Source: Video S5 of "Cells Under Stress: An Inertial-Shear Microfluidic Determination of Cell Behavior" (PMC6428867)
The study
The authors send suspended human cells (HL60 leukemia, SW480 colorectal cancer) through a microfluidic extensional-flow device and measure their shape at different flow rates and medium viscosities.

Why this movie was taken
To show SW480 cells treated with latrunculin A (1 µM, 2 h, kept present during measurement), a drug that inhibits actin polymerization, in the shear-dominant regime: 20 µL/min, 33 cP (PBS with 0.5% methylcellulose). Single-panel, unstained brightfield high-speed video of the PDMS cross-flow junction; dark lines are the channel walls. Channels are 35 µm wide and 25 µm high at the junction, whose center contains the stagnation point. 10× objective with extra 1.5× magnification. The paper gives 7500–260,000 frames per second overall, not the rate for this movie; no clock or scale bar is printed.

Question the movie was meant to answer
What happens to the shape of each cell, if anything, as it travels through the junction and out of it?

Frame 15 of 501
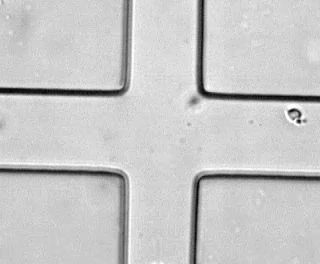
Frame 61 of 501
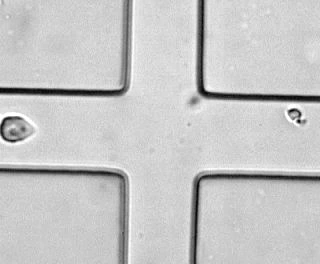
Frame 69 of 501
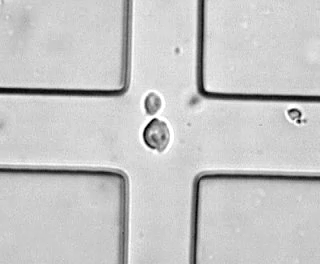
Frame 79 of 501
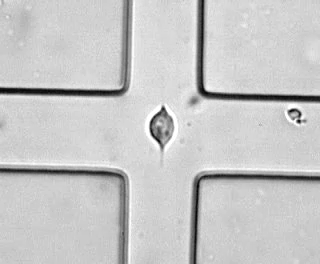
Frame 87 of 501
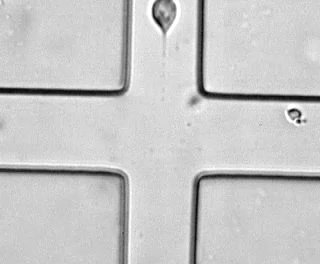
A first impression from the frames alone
A long surface thread is drawn from one pole and breaks into dots while still being pulled. The notes measure a thread growing from about 9 to 14 µm, gapped at about 20 µm, then a row of dots reaching about 29 µm behind the cone; the sheets show the thread at frames 79, 86 and 87 and a dotted line beyond it. Loss of actin support lowers membrane-cortex attachment, and thin membrane tubes can pearl under tension (established). Inferred: a membrane tether pearling or fragmenting within a few frames, which would make the junction a contact-free tether-pulling assay that also sheds vesicles. A sticky extracellular strand carrying debris is the main alternative.

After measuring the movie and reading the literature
Stalled drug-treated cell trails beaded threads
One of seven tracked cancer cells treated with an actin-blocking drug stalled where opposing streams meet, became pointed at both ends and trailed a very thin thread that turned into a row of dots still tied to the cell; with one cell and no untreated cell held as long, the movie cannot show that the drug caused it or what the thread is made of.

What cannot be tested comes first: these movies carry no membrane or DNA dye, and no untreated cell was held as long at the stagnation point. The thread's material and any role of latrunculin are therefore open.

What is seen is one cell of seven tracked in the treated movie. It enters touching a smaller cell, with a short nose at its front (frames 61-65), stalls near the stagnation point and leaves upward. No thread is present before it stalls. Its lower pole then passes from lobe to cone to thread between frames 69 and 73. By frames 79-87 the thread scores 8-15 grey levels against a blank-channel 99th percentile of 4.3. A row of dots extends about 33 µm behind the body by frame 87, and the last two keep their spacing for seven frames. The thread is real.

The first reader's account needs two changes. The leading pole also has a faint thread and a dot running ahead, though that pole had just parted from the small cell. And the trailing dots have not broken free while being pulled: passing specks in the same stretch move down at 8-12 px per frame, yet the last dot moves up after the cell. Beaded and attached is supported; fragmented is not.

The leading explanation, at about even odds, is a membrane tube drawn by fluid drag. Latrunculin A lowers tether force in neutrophils, and the paper's Fig. S5 shows actin clumped instead of forming a continuous ring at this dose.

Evidence against a drug effect or a membrane tube is substantial. After rescaling for flow speed, the two longest-held untreated cells had only about 60% of this cell's slow time, so their lack of threads proves little; an earlier unscaled comparison that looked equal is withdrawn. A free strand with a knot, attached to no cell, unfolds in the same outlet at frames 396-411, so strand-like material exists in the sample. The nose may be an existing bleb drawn out.

The paper measures average shape and strain; the text passages, figures and supplements examined show no threads. Nearest known work is the tether review, where the pull is through a contact; beaded apoptotic protrusions look alike but take minutes to hours. What remains possibly new is contact-free drawing from a suspended cell. A membrane dye, a DNase control and dwell-matched treated and untreated cells would settle it.

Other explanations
1. Sticky extracellular strand (DNA, mucus, debris) caught on the cell: about 22%. For: frames 396-411, a free looped strand with a dark knot unfolds into a straight line; 1 such strand in this movie, 0 found in S4. Against: nothing visible trails the cell at frames 60-69, and the thread merges smoothly with a growing cone. The free strand could itself be shed membrane.
2. Drawing-out of a pre-existing bleb or apoptotic protrusion: about 18%. For: nose at frames 61-65; other treated cells carry blunt appendages (frames 189-193, 310-317, 388-396). Against: no nose at the other pole.
3. Adhesion tether to the small cell that touched the upper pole until about frame 69: could explain the leading thread only (about 25% for that thread); about 5% as a main account.
4. Compression, blur or diffraction streak: under 3%. Flanking columns are empty and dots outlast the cell.
5. Dwell time rather than drug (a rival for cause, compatible with 1-3): OPEN, and the measurement went against my first reading. With the slow threshold rescaled to each movie's inlet speed, the treated cell was slow for 14 frames (358 flow-scaled px; includes time touching the small cell), while the two longest-held untreated cells had 222 and 204, i.e. about 60% as long; total time in the junction was 461 against 333 and 314. An unscaled count (11 against 14 and 13 frames) had looked equal. So 0 of 2 untreated long-dwellers with a thread does not establish drug dependence.

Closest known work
NEAREST OPENED: PMC8230032 (passages read), neutrophil tether review. Same: thin membrane tubes drawn by force, eased by latrunculin A. Differs: the pull is through an adhesive contact, bead or probe. What would be left as new: drawing from a free-floating cell by fluid alone, and beading while attached.
PMC4490561 (passages read): apoptotic monocytes make beads-on-a-string protrusions whose beads shear off; same look; differs - apoptosis, minutes to hours, no flow trap.
PMC12376581 (passages read): tumour cells shed large vesicles under shear at capillary bifurcations; differs - constriction, large fragments.
PMC8471242 (passages read): review of extensional stress on cells; passages found report no threads.
PMC7018976 (abstract opening in search only): beaded membrane nanotube theory.
From memory, not tested: pearling in latrunculin-treated adherent cells (Bar-Ziv and colleagues) and vesicle pearling in elongational flow; searches 24, 25, 34 did not retrieve them.

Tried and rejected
Dwell matching: an unscaled count suggested equal dwell in treated and untreated cells; rescaling showed the untreated cells were held about 60% as long, so that argument is withdrawn. Fragmentation of the trailing thread: rejected for frames 80-85 because the last dot moves against measured outflow. Artefacts: no repeated frames; blank-channel null; side-column controls. The score is not sensitive early: it falls below threshold for the real but short thread at frames 73-78 and for most leading-thread frames, so short threads in S4 could be missed, although none is seen by eye. Other flags (189, 208 in main; 306 in S4) are an appendage, a neighbouring cell and a debris speck. Free-strand search: frames 396-411 real; S4 flags, all at x=189, are an edge effect. Faint specks near the small body at 260-272 are separate debris. S1-S3 samples: tapered tails at high flow but no thin beaded thread.

